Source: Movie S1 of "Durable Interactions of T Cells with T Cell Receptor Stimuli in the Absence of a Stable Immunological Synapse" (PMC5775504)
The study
The authors film freshly isolated resting T cells on flat stimulatory surfaces and measure how each subset interacts with them. They distinguish two modes of contact: a positionally stable one (synapse) and a motile one (kinapse). They also study how long contacts last when the stimulus is restricted to small spots.

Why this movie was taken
It shows the basic assay on a uniform surface, with two human blood CD8 T cell subsets together in one field. Naive cells are labelled red (CMRA dye) and memory cells green (CMFDA dye); the dyes only identify the subset. The glass is coated all over with immobilised OKT3 (anti-CD3 antibody, which triggers the T cell receptor) and the adhesion ligand ICAM1. Live confocal imaging, single panel, field 131.84 µm wide, scale bar 30 µm. The printed clock (h:min:s) runs from 00:00:00 to 01:52:42 over 197 frames, about 35 s apart if evenly spaced.

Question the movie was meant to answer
How do naive and memory human CD8 T cells behave over about two hours on a uniform stimulatory surface, and do the two subsets differ in movement, shape or contact?

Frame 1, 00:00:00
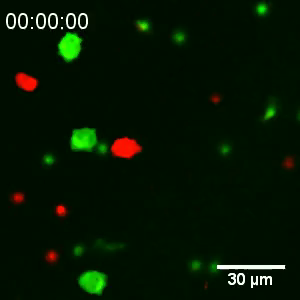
Resting human CD8 T cells are settling onto glass that offers the same signal everywhere: OKT3 crosslinks CD3 and triggers the T cell receptor, while ICAM1 engages the integrin LFA-1. In T cells generally, receptor signalling switches LFA-1 to its high-affinity form and drives actin polymerisation at the cell edge, so a round cell flattens into a broad contact. If actin-driven spreading stays balanced around the rim, the cell holds its place as a synapse; if symmetry breaks into a front and a rear, it crawls while still signalling, as a kinapse. Because the stimulus has no edges or gradient, any choice between these modes, and any difference between CMRA-labelled naive and CMFDA-labelled memory cells, should come largely from the cells themselves.

Cells are at mixed stages of engagement. Three memory and two naive cells already have bright footprints roughly 10–13 µm across, some with angular or spiky margins, so both subsets can respond early. Most others show only small, dim spots of about 5 µm, probably the undersides of round cells that have just touched down, caught by a confocal plane near the glass. One memory cell is small but tapered, possibly polarising. A single frame cannot show which of these contacts are stable or motile.

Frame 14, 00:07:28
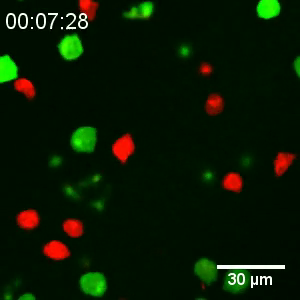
Contact growth after a delay is now the main process: resting cells that had only touched down are committing to spreading. Three naive cells clustered together stay small for about 4–6 minutes, then widen to roughly 9–11 µm, each between samplings little more than a minute apart. A long wait followed by fast expansion suggests that receptor signalling must cross a threshold before actin and LFA-1 drive spreading. Several memory cells also spread, so responsiveness is not unique to either subset.

Once spread, contacts largely hold position, as early synapses would. The three original memory cells keep theirs, while the central naive cell repeatedly redirects its pointed protrusions without travelling.

Some dim memory cells instead elongate and crawl, one covering about 27 µm in 5 minutes. This revises the earlier note: not every small contact is a newly landed round cell. These cells probably scan through limited, weak adhesion, but whether they are signalling kinapses or have yet to engage OKT3 productively is unclear.

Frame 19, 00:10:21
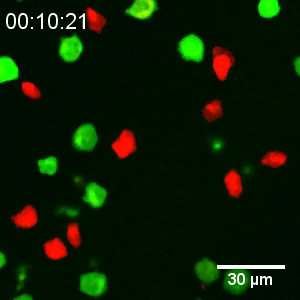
Commitment to a spread contact is now spreading through the memory cells, including some that were crawling. One dim, resting memory cell goes from a two-lobed patch to a contact about 11 µm wide in little over a minute. In the crawling group, a faint, narrow cell stops and expands to about 10 µm between 08:37 and 09:46. This favours the idea that dim crawlers are scanning before full engagement, with receptor signalling probably strengthening LFA-1 adhesion and turning directed protrusion into spreading. Other dim cells keep crawling, and one travels about 14 µm before rounding up.

The naive cell beside the newly spread memory cell also commits, but asymmetrically: it sends out narrow protrusions, then widens into a tapered contact about 15 µm long. Several spread naive cells elongate and shift by 3–6 µm, whereas the established memory contacts stay broad and nearly fixed. This may be early symmetry breaking toward kinapses, but displacements this small do not yet show sustained migration.

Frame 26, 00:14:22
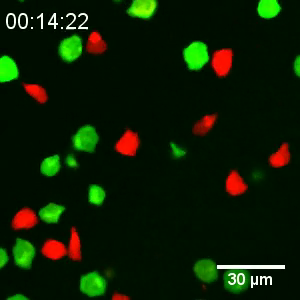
Memory cells keep converting from crawling to anchored contact, while some naive cells now break symmetry strongly enough to travel. Two faint memory crawlers near the naive cluster condense by 10:55 and spread to about 10–13 µm by 11:30, then largely hold position for the next three minutes, strengthening the case that crawling can precede full engagement. Two other dim memory cells keep wandering. One covers roughly 18 µm before its contact turns brighter and angular at the end, perhaps the start of commitment. Spreading is not irreversible: one memory contact narrows from about 10 to 7–8 µm wide without leaving its place.

Among naive cells, one advances about 10 µm in a steady direction and another moves about 7 µm with a tapered end, so the earlier hint of kinapse behaviour is stronger. Front–rear actomyosin polarity probably drives this. It is not universal, because the central naive cell still reshapes almost in place, and another stretches to about 15 µm with less displacement.

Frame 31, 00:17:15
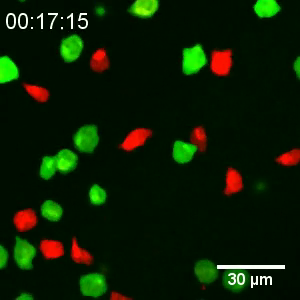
Two more scanning memory cells have now committed, confirming that the angular crawler noted last time was on the point of engaging. It becomes a round contact about 8–9 µm wide by 14:57, widens to about 10 µm, then stays near that spot. The other stays small and dim beside an established memory contact until 16:06, yet covers about 10 µm by 16:40. Such fast expansion after long scanning again fits a threshold in receptor and LFA-1 signalling. Older memory contacts mostly stay put while their margins remodel, one turning four-pointed and another rounding up.

Two dimmer naive cells travel about 6–8 µm, kinapse-like, and one ends against the newly spread memory cell. Their bright zone lies roughly toward the rear, so a thin lamella probably leads and the thicker cell body follows. The central naive cell stretches into a spindle but shifts only about 4 µm. Several naive cells still hold position, so motility is a tendency of this subset so far, not a rule.

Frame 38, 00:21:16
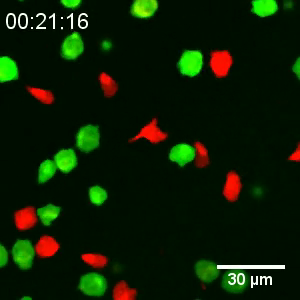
The naive–memory split is now clear but partial: about four of nine naive cells hold a front–rear axis and travel, while nearly every spread memory contact stays within about 2 µm of its place and only remodels its rim.

The central naive cell, which had mostly reshaped in place, now advances about 7 µm. It draws out a narrow tail behind a broad front, which then splits into two arms. Probably rear adhesion releases slowly, while competing protrusions bend its path because the surface supplies no directional cue.

The upper dim naive cell moves steadily for about 11 µm (nearly 3 µm/min) with its bright zone trailing throughout, strengthening the view that a thin lamella leads the thicker body. Another slides about 7 µm past an anchored memory cell, so neither contact with it nor the OKT3 beneath arrests it. A fourth leaves the lower left-hand group, also covering about 7 µm.

The other five naive cells shift only about 2 µm or less, some as broad contacts and one despite a tapered rear, so elongation and travel are separable. One small, dim memory cell scans about 15 µm without spreading.

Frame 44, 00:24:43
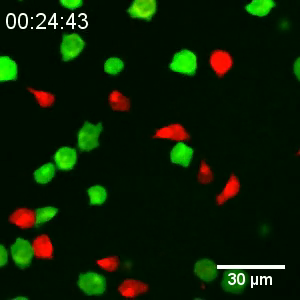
Naive cells sustain their polarised crawling, while another scanning memory cell converts to a spread contact. The central naive cell advances about 9 µm, keeping roughly one heading although its front keeps changing shape. Its thin tail shortens from 22:25 and is nearly absorbed by the end, consistent with rear adhesions releasing gradually under probable actomyosin pull. The upper dim naive cell adds about 8 µm, its bright zone still trailing. The one sliding past a memory cell stretches a tail from that cell's edge, then pulls clear and moves on, so any adhesion between them is brief.

Polarity alone does not ensure travel: the tailed naive cell at far left barely moves, perhaps held by rear adhesion, and some broad naive contacts stay nearly fixed.

The small upper memory cell almost vanishes at 24:09, then covers about 9 µm by 24:43. It was probably only loosely attached before committing within about 35 s. A fainter memory cell still scans, covering about 17 µm. Spread memory cells mostly hold place; one extends a side protrusion at 22:25 and withdraws it.

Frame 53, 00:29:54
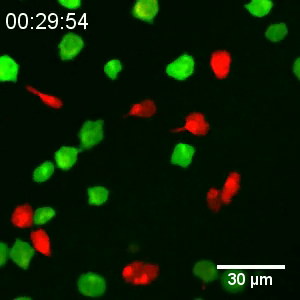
Crawling continues in the naive cells, and their tails show how rear adhesion sets the pace. The central naive cell advances about 11 µm past the anchored memory cell; after losing its earlier tail it draws out a new one by 25:18 and still trails it at the end, so tails form and retract repeatedly. In the far-left naive cell the tail tip stays fixed while the body creeps forward, stretching it from about 14 to 18 µm. This supports the earlier guess that rear adhesion was holding it. The upper dim naive cell also covers about 11 µm, turning its heading while its bright zone stays at the rear.

Naive cells also meet: two merge into one outline by 27:36 but keep separate bright bodies, so they are probably touching or overlapping, not fusing. Another travels about 12 µm and ends against a nearly stationary naive neighbour.

Established memory contacts stay in place. One faint memory cell spreads to about 9–10 µm between 26:27 and 28:10; another drifts and then disappears, probably losing contact with the surface.

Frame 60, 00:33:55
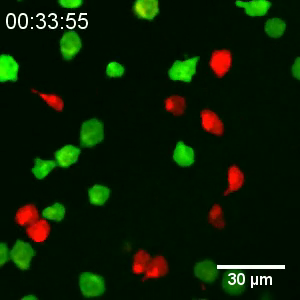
Naive cells continue as kinapses, and contact between them neither fuses nor arrests them. The merged pair resolves into two bodies with a notch between them, confirming the earlier reading of touching or overlap. The other touching pair moves apart in opposite directions: they remain narrowly linked until about 31:03, then part, the brighter cell keeping a tail toward its former neighbour. Two left-hand naive cells instead come together.

The upper dim naive cell travels about 14 µm, its bright body still behind a thin lamella. The central one advances about 7 µm, loses its tail between 31:03 and 32:12, then re-forms its front on a new heading. In the far-left cell, the tail tip now slips forward about 3 µm while the front barely moves, so rear adhesion yields but protrusion also seems weak. One upper naive cell stays put.

Most memory contacts remain anchored synapses despite active rims; one sprouts a side arm. A smaller one shifts nearly 5 µm away from a naive neighbour, so memory anchorage is not absolute.

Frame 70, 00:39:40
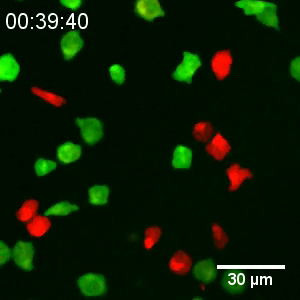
Naive cells keep migrating as kinapses, with front–rear polarity surviving turns and encounters. The upper dim cell briefly protrudes toward a memory cell, redirects by 35:39, then travels about 17 µm in all (nearly 3 µm/min), its bright body mostly trailing. The central cell advances about 11 µm, drawing out a long tail by 36:48 and losing it between 38:31 and 39:40 as its body broadens, another cycle of probable rear adhesion and release. The lower touching pair separates by about 36:48 and each moves 10–12 µm, so contact again does not hold them.

Polarity still does not ensure travel. The far-left naive cell fills out its tail while the tip stays put, and another turns three-armed with little displacement, probably from competing protrusions.

Most memory synapses remain anchored, but one elongates to about 15 µm beside the paired naive cells. Another shifts about 5 µm to touch a memory neighbour, leaving a pointed rear, so memory cells too can break symmetry after spreading.

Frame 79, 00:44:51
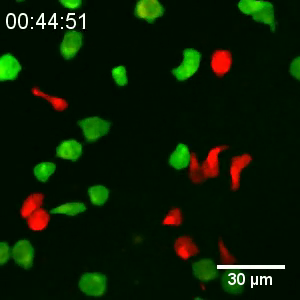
Naive cells remain kinapses even when crowded, while memory contacts mostly stay synapses. A dim naive cell travels about 17 µm (over 3 µm/min), squeezing between an anchored memory cell and a brighter naive cell. It narrows beside the memory cell by 42:33, continues along its edge and leaves a drawn-out rear. The memory cell rounds its outline but shifts only 1–2 µm, so the same encounter leaves one cell motile and the other anchored. The brighter naive neighbour advances about 7 µm, with a curved tail behind it.

Lower down, two more naive cells move about 12 and 7 µm with their bright bodies at the rear, extending the lamella-first pattern. The three-armed cell loses an arm by 40:15 and becomes elongated but barely travels. The far-left cell's tail thins to a strand ending in a knob that stays put, strengthening the case for rear adhesion resisting its body. The upper naive cell rounds up in place.

The spindle-shaped memory cell creeps about 3 µm, a modest exception to memory anchorage.

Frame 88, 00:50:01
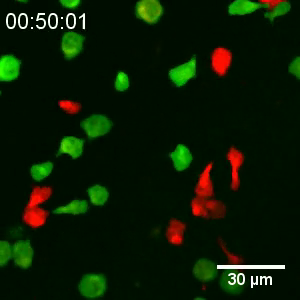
Naive cells continue as kinapses, and the far-left one shows most clearly how its rear was restraining it. Its tail tip slips forward in steps, then between 48:18 and 49:27 the tail is almost absorbed. The cell shortens from about 18 to 10 µm while its front gains about 6 µm. This supports adhesion at the rear yielding, probably under actomyosin pull.

The dim naive cell leaves the anchored memory cell, slides past its brighter neighbour and covers about 18 µm (over 3 µm/min). A second naive cell travels about 12 µm and meets it by 48:18, its bright body trailing. A third protrudes sideways, then turns a broad front onto a new heading, advancing about 8 µm. Polarity still does not guarantee travel: the formerly three-armed cell is now 19 µm long, yet its narrow end stays fixed.

Most memory synapses hold. The bean-shaped one becomes triangular and shifts about 4 µm with a pointed rear. Two touching memory cells partly separate as a naive cell appears between them, though whether it pushed them apart is unclear.

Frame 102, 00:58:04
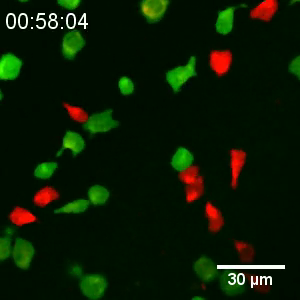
Naive cells continue as kinapses and leave their lower cluster along separate paths, as expected if each cell maintains its own polarity on a surface with no gradient. The dim cell travels about 23 µm (nearly 3 µm/min) one way, while two others move about 15 and 20 µm the opposite way, all with the bright body trailing. The first of these two reaches the anchored memory cell, which barely shifts. The fourth keeps its front leading straight through the crowd, in roughly the dim cell's direction, overlapping an oncoming naive cell by 52:19 without reversing. It drags a long tail that it absorbs only between 57:30 and 58:04, about 15 µm on.

Rear adhesion still limits others. The formerly three-armed cell swings its broad front sideways and back while its narrow end stays fixed. The far-left cell grows a new tail and creeps about 4 µm against a memory cell.

One upper memory cell gives the strongest exception yet to synapse stability: it moves about 10 µm from its naive neighbour, trailing a thin tether. Most others remain anchored.

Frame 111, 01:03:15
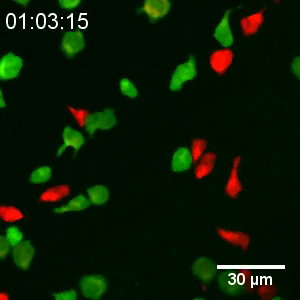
Naive cells remain kinapses, and one shows that its polarity can be reversed. The formerly three-armed cell, long held by its lower narrow end, first has its bulk at the opposite end. Its width evens out by 01:00:57, then the once-fixed end broadens into the front while the old front thins into a tail, moving the cell's centre about 7 µm. Competing actin fronts probably switched dominance, with actomyosin pulling in the new rear. That adds to the earlier reading of rear adhesion: the anchored end could itself become a front.

The touching pair travels about 12 µm together along the anchored memory cell, which barely shifts. Another naive cell covers a similar distance the opposite way, its bright body trailing the thin lamella.

Most memory synapses hold. The tethered upper one stretches its front about 5 µm to a nearly stationary naive cell, its rear still drawn out. At far left, a small memory cell brightens by 01:01:31 and spreads to about 7–8 µm, so commitment still occurs after an hour.

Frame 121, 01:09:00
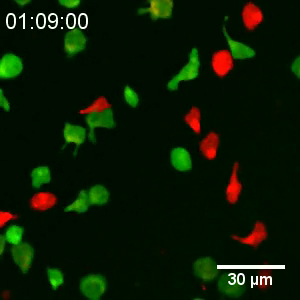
Motility now cuts across the two subsets more clearly. The upper tethered memory cell, already the strongest exception to synapse stability, drives its front about 13 µm past its naive neighbour. Its tail tip moves under 2 µm until about 01:05:33, then slides on to about 7 µm in all, still well behind the front. The rear therefore stretches into a strand, probably because adhesion there holds and then partly yields, while the naive cell stays put. A second memory cell lengthens from about 16 to 21 µm as its ends pull apart, perhaps from opposing protrusions. Other memory synapses hold; one absorbs much of its tail without moving far.

Most naive cells remain kinapses. The touching pair separates: the leader moves about 13 µm and its partner about 9 µm on the same general heading, both with bright bodies trailing. Another slides about 9 µm along an anchored memory cell, drawing out a long tail by 01:07:16 that shortens by 01:09:00. The reversed naive cell keeps its new polarity but creeps only about 3 µm, so switching fronts did not restore fast crawling.

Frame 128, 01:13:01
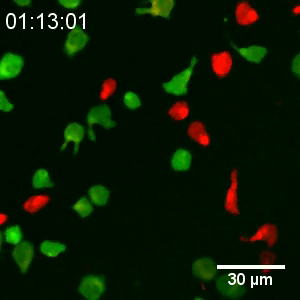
Polarity is being redirected and resolved in both subsets. The leading naive cell of the former pair puts out a side protrusion at 01:10:09, and its bright body then swings in behind it by 01:11:18. Its partner also turns, and each travels about 7 µm, so a new lamella seems to set the heading before the thicker body follows. The naive cell sliding along the anchored memory cell absorbs its tail between 01:09:34 and 01:10:09, then pulls clear, moving about 9 µm; the memory cell stays put. Such quick recoil suggests that rear adhesion gave way abruptly.

The upper tethered memory cell advances about 5 µm. Its tip stays fixed while the strand fades, leaving what may be a membrane remnant or a tether too thin to see. The stretched memory cell resolves its two-ended shape into a broad front and narrowing rear, as one end wins. A small memory cell crawls about 13 µm, then slows and elongates. Most other memory synapses hold.

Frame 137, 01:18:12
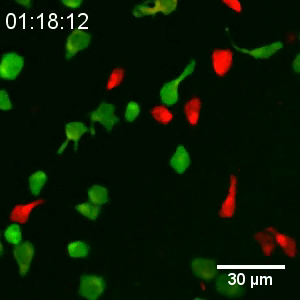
Naive cells again show that contact does not stop a kinapse. The two former partners, which had turned, meet by 01:15:54 but part within about 35 s, ending about 8 and 10 µm from their starting points. Both bright bodies trail, so each lamella keeps its own heading. Two lower naive cells overlap, then stay linked at one edge as the brighter one advances about 10 µm after absorbing its earlier tail. The reversed cell still only creeps, and one broad naive contact stays put.

The upper memory cell pushes its front about 7 µm. Its strand is visible again by 01:13:36, so the isolated spot was the end of a continuous tether, not a detached remnant. The tip later slips about 4 µm, probably as rear adhesion yields. The stretched memory cell gains about 5 µm at its rounded front while its tail barely moves, and the small memory crawler covers about 11 µm. Most other memory synapses hold.

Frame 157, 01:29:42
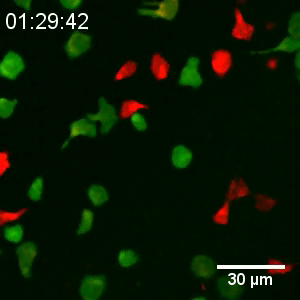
Competing ends inside one memory cell now produce a polarity reversal. By 01:22:13 the stretched memory cell's narrow upper end widens while its lower front shrinks, and by 01:23:57 most of the cell lies at the former rear. Earlier I read the lower end as having won; that dominance was temporary. A naive cell slides across the lower front during the switch, so contact may have tipped the balance, though timing alone cannot prove it. The naive cell travels on about 24 µm (roughly 2 µm/min), bright body trailing.

Motility is now substantial in some memory cells: a small lower one covers about 22 µm, as fast as many naive cells. The upper tethered cell moves toward a memory neighbour as its tail tip slips about 15 µm progressively, consistent with weakening rear adhesion.

Among naive cells, a dim one crosses about 26 µm to the formerly reversed cell, whose tail shortens or becomes hidden on contact. The bright, broad naive cell and many memory synapses still stay put.

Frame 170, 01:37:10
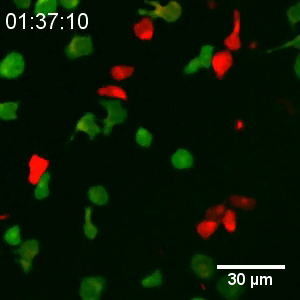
Naive cells continue as kinapses, with contacts redirecting rather than stopping them. One crosses about 29 µm (nearly 4 µm/min) on an almost straight course into a group of three naive cells, which had also moved 9–14 µm. Another travels about 18 µm upward. A third overlaps a broad memory cell, then slides over its far edge, about 10 µm away; the memory cell shifts only about 4 µm.

A bright naive cell enters at the left edge, rounds up near 11 µm wide at 01:36:01, then elongates against a memory cell that had extended a narrow arm toward it by 01:33:09. Rounding was therefore a pause in polarity, not a lasting synapse.

A tiny naive-labelled contact wanders about 30 µm and nearly vanishes at 01:36:01, probably a loosely attached scanner like the early memory crawlers, though a fragment is possible.

Most memory synapses hold, but the small lower one crawls about 14 µm. A tailed memory cell's tail thins almost to nothing while its body stays, so retraction need not drive travel.

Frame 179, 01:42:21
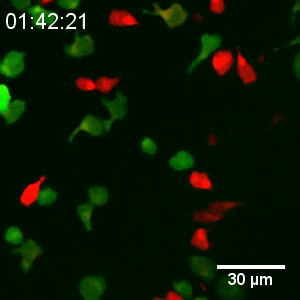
Polarity is being reset within cells of both subsets, and the memory cells show more reshaping than travel. The narrow lower memory cell reverses: its broad lower end empties while its upper end widens against a memory neighbour by 01:40:03, probably because a new actin front became dominant. In the tailed memory cell, the tail fills again by 01:38:54, ending near its earlier tip. That corrects my last note: it had thinned without retracting, so rear adhesion probably persisted.

The bright naive cell first curves around its memory neighbour, then makes its opposite end the front, moving about 11 µm with a tail at the former leading side. The memory cell rounds up and shifts about 5 µm.

Other naive cells remain kinapses despite contact. One crosses the lower group and goes about 21 µm (4 µm/min); another slides about 16 µm (over 3 µm/min) past the broad naive cell, which stays put. Most memory synapses hold, although the small lower crawler covers about 14 µm.

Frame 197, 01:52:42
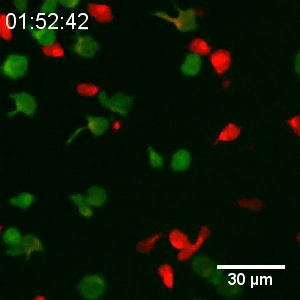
Over the last ten minutes the split holds in its final form: most naive cells stay kinapses and most memory cells stay synapses, with exceptions in both subsets. A naive cell meets a broad memory cell by 01:44:04, moulds into a thin crescent along its edge, then detaches by 01:49:15, travelling about 25 µm overall while the memory cell stays fixed. Other naive cells cover 20–33 µm at 2–3 µm/min, while the broad naive one still does not move.

Polarity reverses again. A dim naive cell's bulk shifts about 15 µm into its former tail between 01:49:15 and 01:50:58, probably as the old tail tip becomes the front and actomyosin contracts the other end. The stretched memory cell that reversed earlier does so again: its tail end swells from about 01:49 and it rounds up there by 01:50:58, as a naive cell presses against its broad end; contact may have triggered this. Another memory cell creeps about 10 µm.

On this uniform stimulus, then, the subsets differ in the balance between stable and motile contact, not absolutely.

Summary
Immobilised OKT3 triggers the T cell receptor and ICAM1 supports LFA-1 adhesion. Engaged cells flatten, then hold a balanced contact (synapse) or break symmetry and crawl (kinapse). At 00:00:00 a few cells of both subsets were already spread. Over the next 30 minutes others followed abruptly, including dim memory cells that had crawled first, consistent with a signalling threshold.

From about 00:14 to 00:21 the subsets diverged. About half of the naive cells travelled, mostly at 1.5–3 µm/min and at times up to 4, with bright bodies usually behind thin lamellae and tails that stretched and were absorbed. The other naive cells held broad contacts or were elongated but slow. Nearly all spread memory cells stayed put and remodelled their edges. Naive cells slid past neighbours without lasting arrest.

After about 00:58 the travelling share of naive cells tended to rise, more memory cells grew tails or moved, and cells of both subsets reversed polarity (naive around 01:01 and 01:50, memory around 01:22, 01:39 and 01:50). The split nevertheless persisted to 01:52:42. Actomyosin contraction and adhesion release probably drive this, but neither was labelled.

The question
Yes, the subsets differ, but in balance rather than absolutely. In most intervals after 00:14, roughly half to three quarters of the naive cells in full view moved faster than 1 µm/min net. Among about 13 spread memory cells, none to two did so before 01:03 and at most four later. Memory contacts were also rounder and somewhat larger (median about 70–75 against 50–60 µm²). Frames at 00:21:16 and 00:44:51 show the contrast in shape, and the intervals around them show it in movement. Exceptions are clear: one broad naive cell holds its position from 00:21:16 to 01:52:42, several other naive cells barely travel in the first hour, and some memory cells crawl, especially after 00:58.

The movie answers the question clearly in kind for this field, but only partly in quantity: it is one field with few cells, no dye swap and no measure of signalling.

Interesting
1. Dim memory cells often crawled before spreading abruptly (00:07–00:25), usually within about a minute. Weak scanning may precede a receptor threshold. A related study reports that human memory CD8 cells switch more readily than naive ones from low-adhesion scanning to a high-adhesion immature synapse [PMC6643047]. I am fairly sure of the sequence but unsure of the cause. Calcium imaging with interference reflection, at several OKT3 densities, would test it.

2. Polarity reversed when a tail became the new front, in both subsets, sometimes as another cell arrived. Anchored rears may retain the capacity to protrude, and contact may tip the balance. The reversals are clear; the contact trigger is speculative. Live actin and myosin reporters, sparse plating and local Rac photoactivation would separate these.

3. Some memory contacts appear to lose symmetry late, growing arms and tails; two on the left creep about 20 µm between 00:21:16 and 01:52:42, far slower than travelling naive cells. Synapses may decay into slow kinapses as receptors are downregulated, or as WASP is lost and tension across the contact falls, as shown for other T cells [PMC7049817]. Phototoxicity could contribute, since the dye in anchored memory cells fades by roughly half or more. I am moderately sure of the trend. Longer tracking with reduced light, surface CD3 and WASP measurement and swapped dyes would test it.

